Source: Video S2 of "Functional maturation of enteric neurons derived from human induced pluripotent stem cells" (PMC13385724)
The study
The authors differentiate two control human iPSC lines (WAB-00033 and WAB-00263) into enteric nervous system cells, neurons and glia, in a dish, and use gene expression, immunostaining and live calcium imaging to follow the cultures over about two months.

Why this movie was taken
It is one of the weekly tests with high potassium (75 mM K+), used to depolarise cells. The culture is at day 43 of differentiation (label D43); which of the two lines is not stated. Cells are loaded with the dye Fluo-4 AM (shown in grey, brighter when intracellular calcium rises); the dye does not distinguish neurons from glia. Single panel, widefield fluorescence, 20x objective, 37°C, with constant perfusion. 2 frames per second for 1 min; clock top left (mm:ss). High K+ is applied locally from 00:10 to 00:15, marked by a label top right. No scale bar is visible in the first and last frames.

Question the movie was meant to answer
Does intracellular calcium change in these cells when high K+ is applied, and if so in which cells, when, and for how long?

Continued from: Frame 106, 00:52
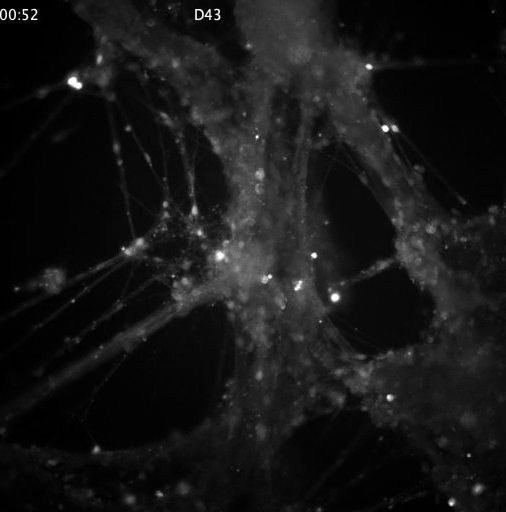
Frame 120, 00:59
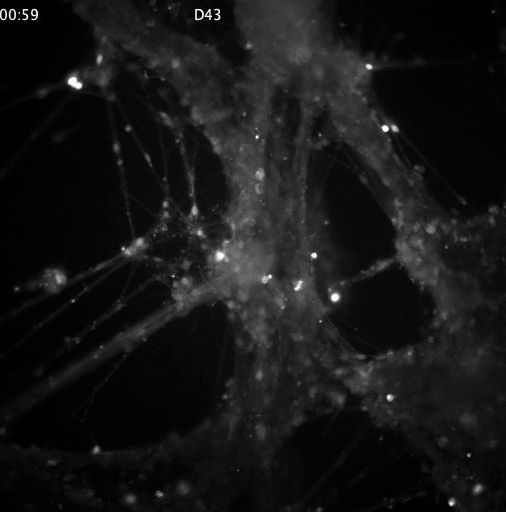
Calcium rises in a second cell of the small, isolated cluster beside the far-left neurites, more than 40 seconds after the stimulus label vanished. Its Fluo-4 signal changes little until about 00:56, then climbs over some two to three seconds to well over one and a half times its earlier level by the last frame. The rise stays inside one fixed cell outline, so a bright body drifting onto the cluster is unlikely. Neither its neighbours nor the nearby neurites follow, and this is a different cell from the one that had its own transient at about 00:33.

The gradual climb fits calcium release from stores, or a slow response to a local signal such as ATP, better than an action-potential burst, which would usually rise within a frame or two. Lingering K+ is unlikely, because it should act on neighbours too and this cell also ignored the K+ pulse. The movie ends before any decay. Cells in this cluster, perhaps glia or progenitors, can therefore be active one at a time without firing in step with the network.

Elsewhere the cords fade at most marginally, so the high-K+ response has ended as a large, mostly reversible, culture-wide load that decayed over many seconds. Which responders are neurons or glia remains unknown.

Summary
These cells keep cytosolic calcium low until depolarisation opens a route for entry. From 00:00 to about 00:12 the cords, somata and neurites were quiet, although the high-K+ label appeared at about 00:09-00:10. Fluo-4 signal then rose first in the lower-right tissue and right-hand cord, and about half a second to a second later in the left bundle and neurites. Loose bodies drifted the same way, so K+ was probably sweeping across and depolarising cells directly through voltage-gated calcium channels. A network-wide step came at 00:15 as application ended, strongest in the late regions, and most areas peaked at about 00:15-00:16.

Recovery began almost everywhere by 00:17. The average response halved by about 00:19-00:20, was under a fifth of its peak at 00:26 and near zero by about 00:37-00:45. Pumps, exchangers and organelles probably cleared the load, with lingering K+, mitochondrial release or firing slowing it. Two cells of an isolated far-left cluster, flat during high K+, had their own slow calcium rises: one peaked at about 00:33, the other was still climbing at 00:59.

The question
The movie answers it largely. Intracellular calcium clearly rises with high K+: compare 00:00 with 00:14 and 00:15. Nearly all tissue responds, including the central clump, the cords, the upper-right junction, the left neurites and their somata, and the lower-right sheet, which is dim at rest but among the first to rise. The isolated far-left cluster is the clear exception. Onset is about 2-3 s after the label, half-recovery takes about 4-5 s from the peak in most regions and up to 7 s in small left somata, and most cells are at baseline by 00:45; saturation blurs the brightest peaks. Which responders are neurons or glia cannot be told from Fluo-4. There is no control application of normal medium, but the day-43 movies with DMPP or ATP, in other fields, show only sparse rises when those drugs are applied. A culture-wide response to local application alone is therefore unlikely, though the flow disturbance was larger here.

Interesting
1. Recovery differs between cells. The thick left bundle, the cord above the clump and the long process leaving the upper-right junction are almost back at rest by 00:26, while small somata among the left neurites keep about a third of their response. Thin neurites may extrude faster, or K+ washout, firing or buffering may differ. Fairly sure of the difference, not its cause. Test: uniform K+ with a tracer dye, a lower-affinity indicator, then neuronal and glial staining of the same field.

2. In the isolated far-left cluster, two cells ignore high K+ yet each rises later, one after the other. The complete event lasts about 6.5 s at half height and is nearly symmetrical, whereas most spontaneous events in the day-57 movie last about 1 s. In enteric cultures, delayed, near-Gaussian transients mark glia answering neuronal ATP [PMC3801083], so these may be glia or progenitors using store release. Moderately sure the events are real; low confidence in identity, because they may be spontaneous and K+ may have missed the cluster. Test: longer recording, P2Y block, store depletion, then staining.

3. A compact body at the upper-right junction and one on the right cord's outer edge were dim just before the response, rose with high K+ and were still bright at 00:59 while their neighbours recovered. They may be failing to clear calcium. Moderate confidence in the persistence, low in the cause. Test: a viability dye and a second K+ pulse.

